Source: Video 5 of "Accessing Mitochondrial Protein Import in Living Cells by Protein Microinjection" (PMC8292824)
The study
The authors microinject purified fluorescent proteins into living cultured human cells and follow by confocal microscopy where the proteins go, with and without a mitochondrial targeting sequence (MTS) and under drug treatments.

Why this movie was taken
It shows a cell without drug treatment, for comparison with other injected proteins and treatments. The cell is from a HEK293 line stably expressing MTS-Dendra2, a fluorescent protein that marks mitochondria (green). It was injected with MTS-SNAP-tag protein carrying the targeting sequence of COX8A and labelled with the dye Rho14 (red). Three windows show the same field: left, mitochondria (green); centre, injected protein (red); right, merge, where overlap of the two colours looks yellow. Imaging began after the injection, at 37°C, with one frame every 2 min. The printed clock (h:min) runs from 00:00 to 01:18. Scale bar 10 µm.

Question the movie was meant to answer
How is the injected protein distributed in the cell over time, and does its distribution relative to the mitochondria change or stay the same?

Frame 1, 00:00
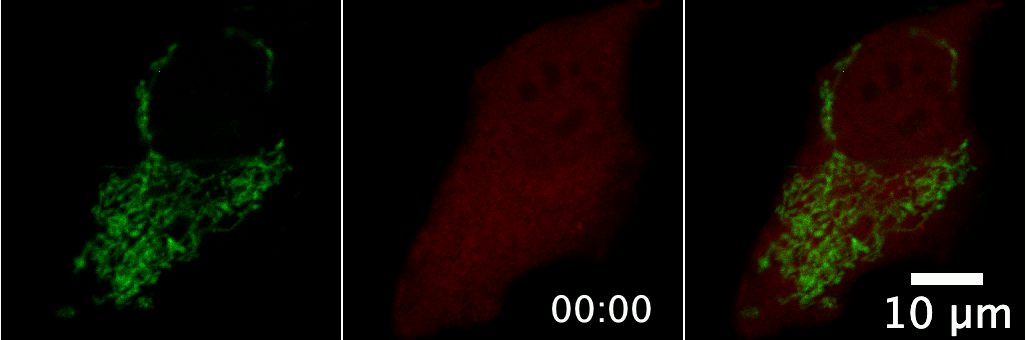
This living HEK293 cell holds two pools of protein aimed at the same place. MTS-Dendra2, which the cell makes itself, has already been imported and marks the mitochondrial matrix. MTS-SNAP-tag, labelled with Rho14, was injected into the cell as finished, folded protein.

From other work, presequences like that of COX8A are recognised by the TOM complex in the outer membrane and passed to TIM23 in the inner membrane. Membrane potential draws the presequence in, the ATP-driven mtHsp70 motor moves the rest of the chain through, and a matrix peptidase removes the presequence [PMC8770809]. The experiment asks whether this machinery can capture a ready-made precursor from the cytosol and how fast, in a cell whose import is not blocked by drugs.

At the first time point, the mitochondria form a dense, branched network on one side of the nucleus, with a few threads squeezed around the nuclear rim. The injected protein has spread through the cytosol and into the nucleus, where it is sparse in several dark bodies, probably nucleoli. At roughly 20 kDa, it can probably diffuse through nuclear pores. The mitochondria are slightly poorer in it than the cytosol beside them, by about 6%, so they still displace the soluble protein and little can have entered. Their faint contrast is expected of organelles thinner than the optical section.

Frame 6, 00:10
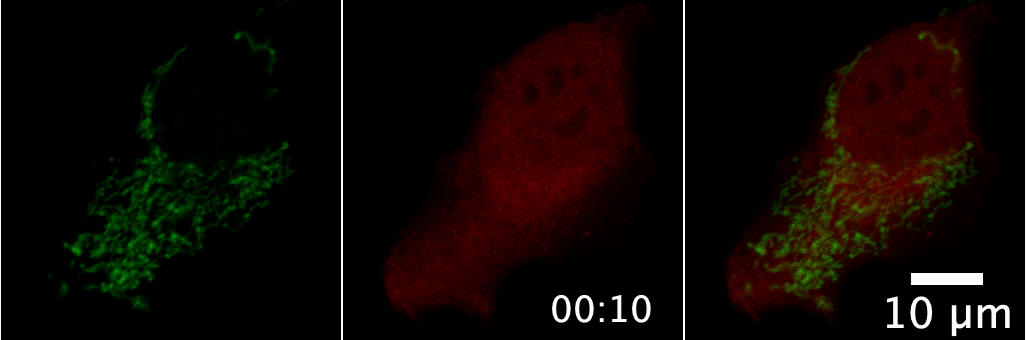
Ten minutes in, the cell still holds nearly all of its MTS-SNAP-tag outside the mitochondria. To the eye the injected protein remains smooth through cytosol and nucleus and sparse in the probable nucleoli, with no threads matching the Dendra2-marked network. Yet the mitochondria, about 6% poorer in protein than their surroundings at 00:00, now differ by only 1 to 2%. They may be starting to fill, or a change in cell thickness may be hiding the difference. Because SNAP-tag arrives folded, unfolding at the import pore may slow its entry, but this movie cannot show which step is limiting.

The cell is also changing shape. Its thin margins on both sides of the network fade from about 00:04 and leave fine fibres behind, while the protein looks brighter in the nucleus and neighbouring cytoplasm. These two compartments brighten together, which argues against selective nuclear uptake; the cell is probably thinning at its edges and thickening centrally, though a focus shift could contribute.

The mitochondria rearrange into a looser mesh with shorter-looking segments, but real fission is hard to separate from threads leaving the optical section. The gradual Dendra2 dimming is probably partly bleaching, so it is not evidence of lost matrix protein.

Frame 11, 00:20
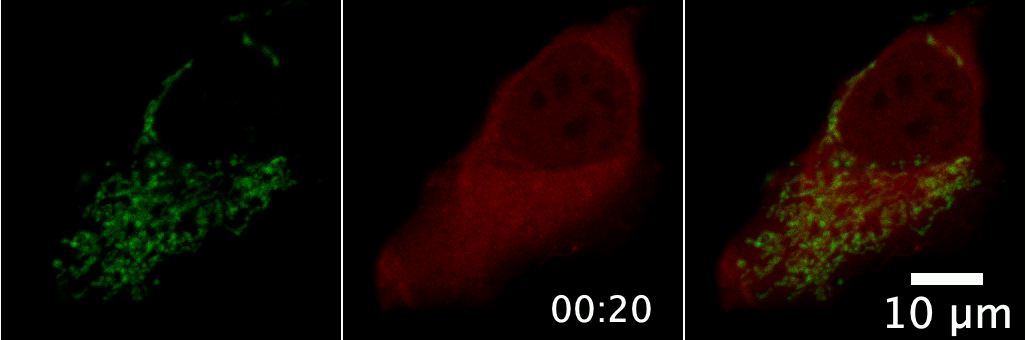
The mitochondria begin to hold more MTS-SNAP-tag than the cytosol around them, just as the protein also splits between nucleus and cytoplasm. Having been slightly poor in it at the start, the mitochondria match their surroundings by about 00:14 and are around 6% richer by 00:20. The excess is too faint to trace single threads, but it follows the Dendra2 pattern, while Dendra2 itself is no brighter than before, so leakage between the markers is unlikely. Import or surface binding could both explain it.

Meanwhile the nuclear signal falls by about a fifth from 00:10, and the perinuclear cytoplasm brightens by about a quarter, until the nuclear edge stands out as a sharp boundary. The nucleoli stay sharp, so a large focus shift is unlikely, although a modest change in cell height could contribute. Capture by mitochondria may draw on the nuclear pool, but the smooth cytoplasm brightens as well, so protein is probably also held there, perhaps by chaperones. The margin toward the cell's far end brightens too, including the flank that had dimmed, so the cell has probably thickened there again.

The mitochondria look shorter and more beaded, with some rounded pieces, which suggests fragmentation, possibly a response to injection or illumination.

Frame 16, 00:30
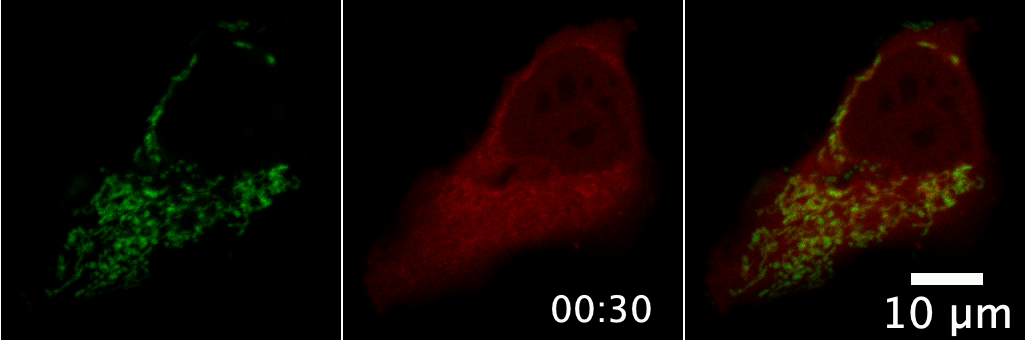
The mitochondria are now visibly gathering the injected MTS-SNAP-tag. From about 00:28 the cytoplasm turns mottled, and the brighter grains tend to coincide with the Dendra2-marked threads, on both the near and far flanks and in the strand along the nuclear rim. The mitochondria now exceed their surroundings by roughly 10 to 15%, about double the excess at 00:20, so this is a continuation of slow uptake. The nucleus keeps dimming relative to the cytoplasm. Much protein is still diffuse, so single threads are hard to follow, and surface binding cannot be separated from entry into the matrix.

Beside the nucleus, a thin gap poor in injected protein follows the nuclear edge, and from about 00:26 it widens into a pocket. Small Dendra2-bright bodies line the gap and then sit inside the pocket, with little injected protein. Their lack of label says little about import, because the precursor may not reach them. They could be mitochondria enclosed in a swollen membrane compartment, or belong to an uninjected neighbour pressing into this cell.

The network now includes longer threads on the far flank, so progressive fragmentation, suggested at 00:20, looks less likely; the beading may have been partly reversible or due to the optical section.

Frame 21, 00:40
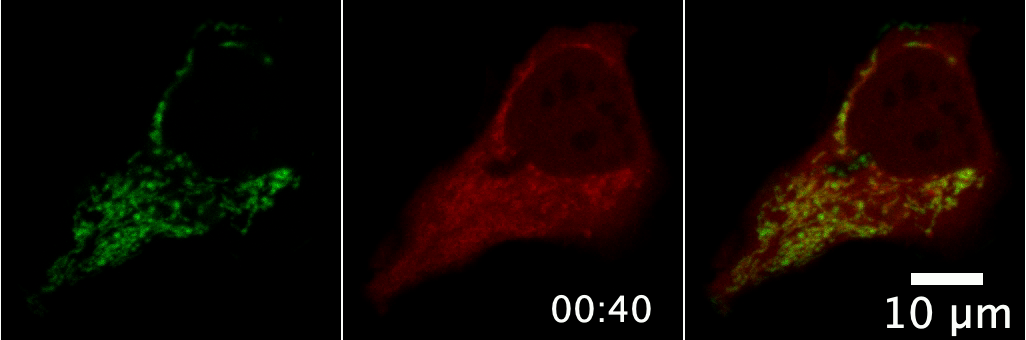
The mitochondria keep gathering the injected MTS-SNAP-tag. The mottling seen at 00:30 gradually resolves into short threads and grains, many of which coincide with Dendra2, including the strand along the nuclear rim and the cluster on the far flank. The nucleus also dims slightly further. This fits a slow capture of precursor from the cytosol, with the nuclear pool probably draining to resupply it. Much protein remains diffuse, and some bright patches near the nucleus have little Dendra2. Surface-bound and imported protein still look the same here.

The cell draws in its thin margin below the network, leaving a concave edge and a tapered tail, and the mitochondria are crowded together along that edge. Gathering of the network alone would not make the protein match individual threads better.

The pocket beside the nucleus splits into two and partly rejoins, so it is mobile. The Dendra2-bright bodies stay inside it and still lack injected protein while mitochondria a few micrometres away gain it. They could be enclosed in a degradative compartment, or belong to an uninjected neighbour pushing into this cell.

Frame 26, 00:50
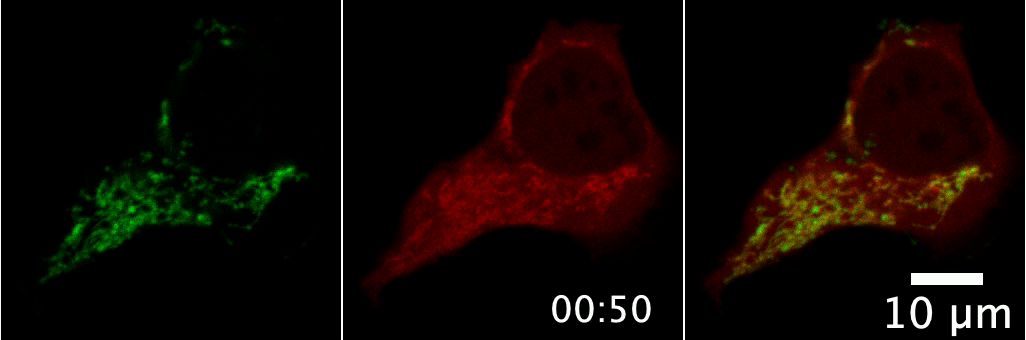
The mitochondria keep accumulating injected MTS-SNAP-tag, and the protein now traces threads through much of the Dendra2-marked network, as well as the strand along the nuclear rim. The nucleus dims a little further and a cytosolic haze remains, so capture is probably still drawing on a soluble pool. The gradual sharpening over these ten minutes suggests slow, continuing uptake, although binding to the outer membrane would look the same.

The mitochondria do not all carry the same mix: several rounded bodies keep mostly Dendra2, while some threads near the nucleus are rich in injected protein. They may differ in import capacity or in Dendra2 content.

The pocket beside the nucleus shrinks to a faint grey patch by about 00:46, and its Dendra2-bright bodies scatter but still lack injected protein. They could belong to a neighbour above or below, or be import-incompetent mitochondria. Because they stay unlabelled under the same illumination, light-driven conversion of Dendra2 to its red form is an unlikely source of the network signal.

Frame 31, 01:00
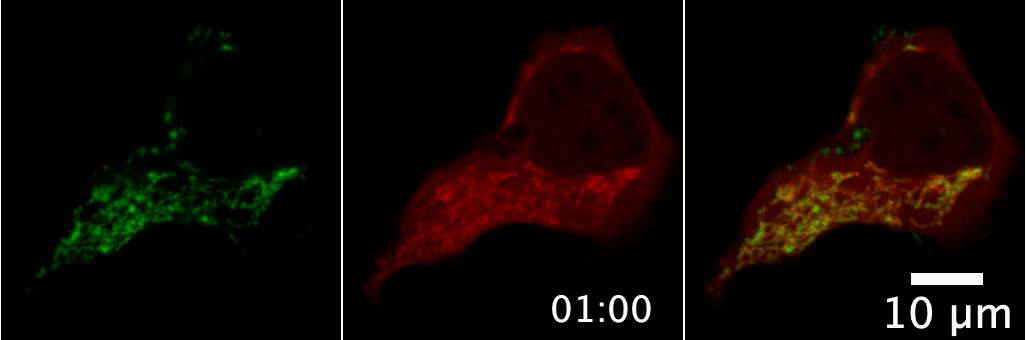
The mitochondria are now where injected MTS-SNAP-tag is most concentrated. Its threads sharpen across the network, including fine single tubules near the nucleus by 00:58, and most match Dendra2. The nucleus loses a little more, while the smooth cytosol on the far flank holds its brightness, so the threads stand out because they gain protein and not because the cytosol empties. A steady cytosol beside a draining nucleus fits slow resupply from the nucleus. A nuclear and cytosolic remainder persists, so capture is incomplete after an hour; some molecules may be waiting to be imported, while others may be unable to enter. Matrix import is the likely endpoint, but surface binding is still not excluded.

The pocket beside the nucleus reopens from about 00:54, and bodies carrying only Dendra2 again sit in it. They line up with others along the cell margin, and similar ones lie at or beyond its edge elsewhere. An uninjected neighbour pushing into this cell now seems more likely than import-incompetent mitochondria. If so, its mitochondria serve as an internal control: Dendra2 alone does not produce the injected-protein signal.

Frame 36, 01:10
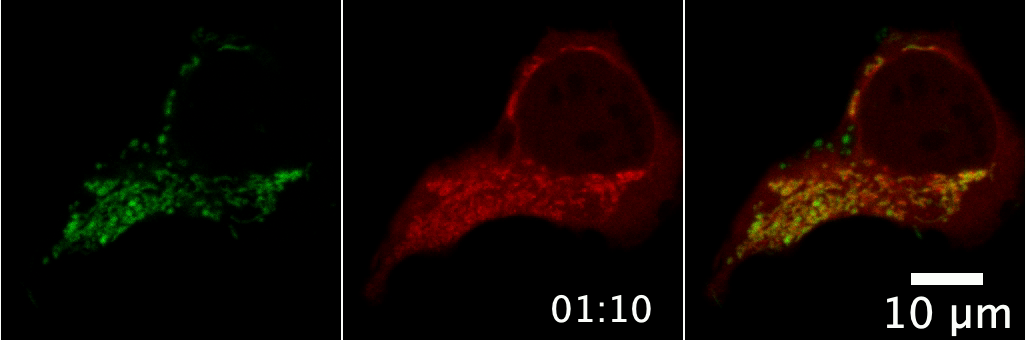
The mitochondria now hold the injected MTS-SNAP-tag stably: as the network is remodelled, the protein moves with it. Between 01:00 and 01:10 the lower edge of the network draws in by about 1.5 µm toward the nucleus and packs into a slightly smaller band, leaving the tail emptier. The injected protein follows the same rearrangement. Co-movement argues against separate aggregates or other membranes, but outer-membrane binding would travel with the organelle too.

Along the nuclear rim, Dendra2 segments become clearer from about 01:04 and match the injected-protein strand, probably because mitochondria slid into the optical section. The mitochondria still gain contrast over their surroundings, while the nucleus and smooth cytosol hardly change. Uptake may continue slowly, but packing or focus could also brighten the network without new transfer; the movie cannot say which.

The pocket beside the nucleus narrows, yet its Dendra2-bright bodies still lack injected protein. Their persistence outside the shared pool fits the uninjected-neighbour explanation.

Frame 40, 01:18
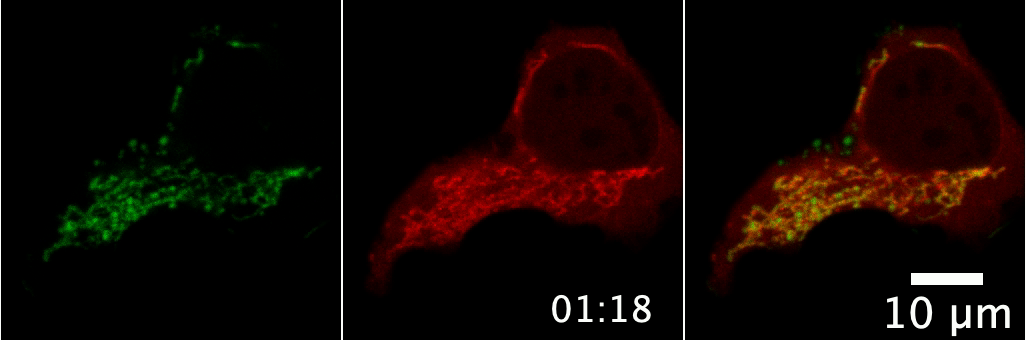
The mitochondria end the movie as the main site of injected MTS-SNAP-tag concentration; the protein now outlines a connected tubular mesh beneath the nucleus and smooth threads along its rim. Most of these match Dendra2, though the ratio still varies between mitochondria. Mitochondrial contrast keeps rising to the last frame. The whole cell section brightens too, while the nucleus and smooth cytosol keep a steady remainder, so part of this sharpening probably reflects tubules entering focus and not new uptake.

Over 78 minutes the mitochondria went from slightly poor in the protein to clearly rich in it, as expected if the import machinery accepts a ready-made precursor in this untreated cell. About a third of the visible signal now lies above the cytosolic level, so a large pool remains outside. In the companion movie of SNAP-tag without a presequence, mitochondria stay dark against the injected protein, and in a CCCP-treated cell their contrast stays low and does not build up. These support a need for targeting and membrane potential, but each is one cell, and matrix entry would still need, for example, a protease-protection or TIM23-depletion test.

The cytoplasm bounding the pocket beside the nucleus becomes faint on its outer side. The Dendra2-only bodies remain there, which fits a neighbour indenting this cell better than an enclosed degradative compartment.

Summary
This HEK293 cell gradually moved a substantial share of its MTS-SNAP-tag, roughly a third of the signal visible in this section, from a soluble pool to its mitochondria. In other work, TOM and TIM23 carry such precursors inward, powered by membrane potential and mtHsp70 [PMC8770809]; the movie shows the redistribution, not these steps. At 00:00 the injected protein filled cytosol and nucleus, sparing probable nucleoli, and was slightly reduced where Dendra2 marked mitochondria. That deficit faded, the mitochondria matched their surroundings near 00:14, and they were about 6% richer by 00:20. Over the same period the nucleus dimmed relative to the cytoplasm, making its edge sharp by 00:20. Mottling that matched the network appeared near 00:28 and resolved by 00:40 into threads and grains. By 01:00 the protein was most concentrated in the network, and at 01:18 it traced connected tubules and rim strands above a dim remainder. This slow course fits gradual capture, with the nucleus probably resupplying the cytosol. The cell also drew in its margins into a tapered tail, and its mitochondria were packed beneath the nucleus, carrying the injected protein with them.

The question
The distribution changes. Mitochondria are slightly poor in injected protein at 00:00, faintly rich at 00:20, visibly matched by grains and threads at 00:30 to 00:40, and traced through most of the network at 01:00 and 01:18, leaving a nuclear and cytosolic remainder. The movie answers the localisation question clearly for this cell. It answers only partly whether the protein was imported, because outer-membrane binding and matrix entry look alike at this resolution. The late sharpening could also owe something to focus and cell thickness, but these cannot readily turn a deficit into a match with Dendra2. In the companion movies, SNAP-tag without the MTS stays reduced at mitochondria for nearly two hours, and in a CCCP-treated cell mitochondrial contrast stays low without building up. These support a need for the presequence and the membrane potential, with one cell for each condition.

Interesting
1. The nucleus loses injected protein while the cytoplasm, and not only the mitochondria, brightens. Cytosolic chaperones or mitochondrial receptors may retain precursor. In the companion movies the CCCP-treated cell's nucleus is darker than its cytoplasm from the start, whereas SNAP-tag without the MTS is at least as bright in the nucleus, which hints that the presequence causes retention without needing full import. I am moderately confident of the shift, but not of its cause. Z-stacks with an inert co-injected dye would control for thickness, and repeated cells would test the presequence's role.

2. Dendra2-bright bodies beside the nucleus lack injected protein (from about 00:26 to 01:18), within or along a pocket that changes shape. A neighbour indenting this cell seems likelier than import-incompetent or enclosed mitochondria, with moderate confidence, because similar Dendra2-only threads lie beyond the cell's edge. A membrane dye and z-stacks would distinguish a neighbour; lysosomal and membrane-potential markers would test the alternatives.

3. The ratio of injected protein to Dendra2 varies between mitochondria, including at 01:18. Import capacity may differ, or Dendra2 may be unevenly distributed or bleached; confidence in a functional difference is low. Ratio tracking in z-stacks, alongside a potential dye and a second matrix marker, would test this.

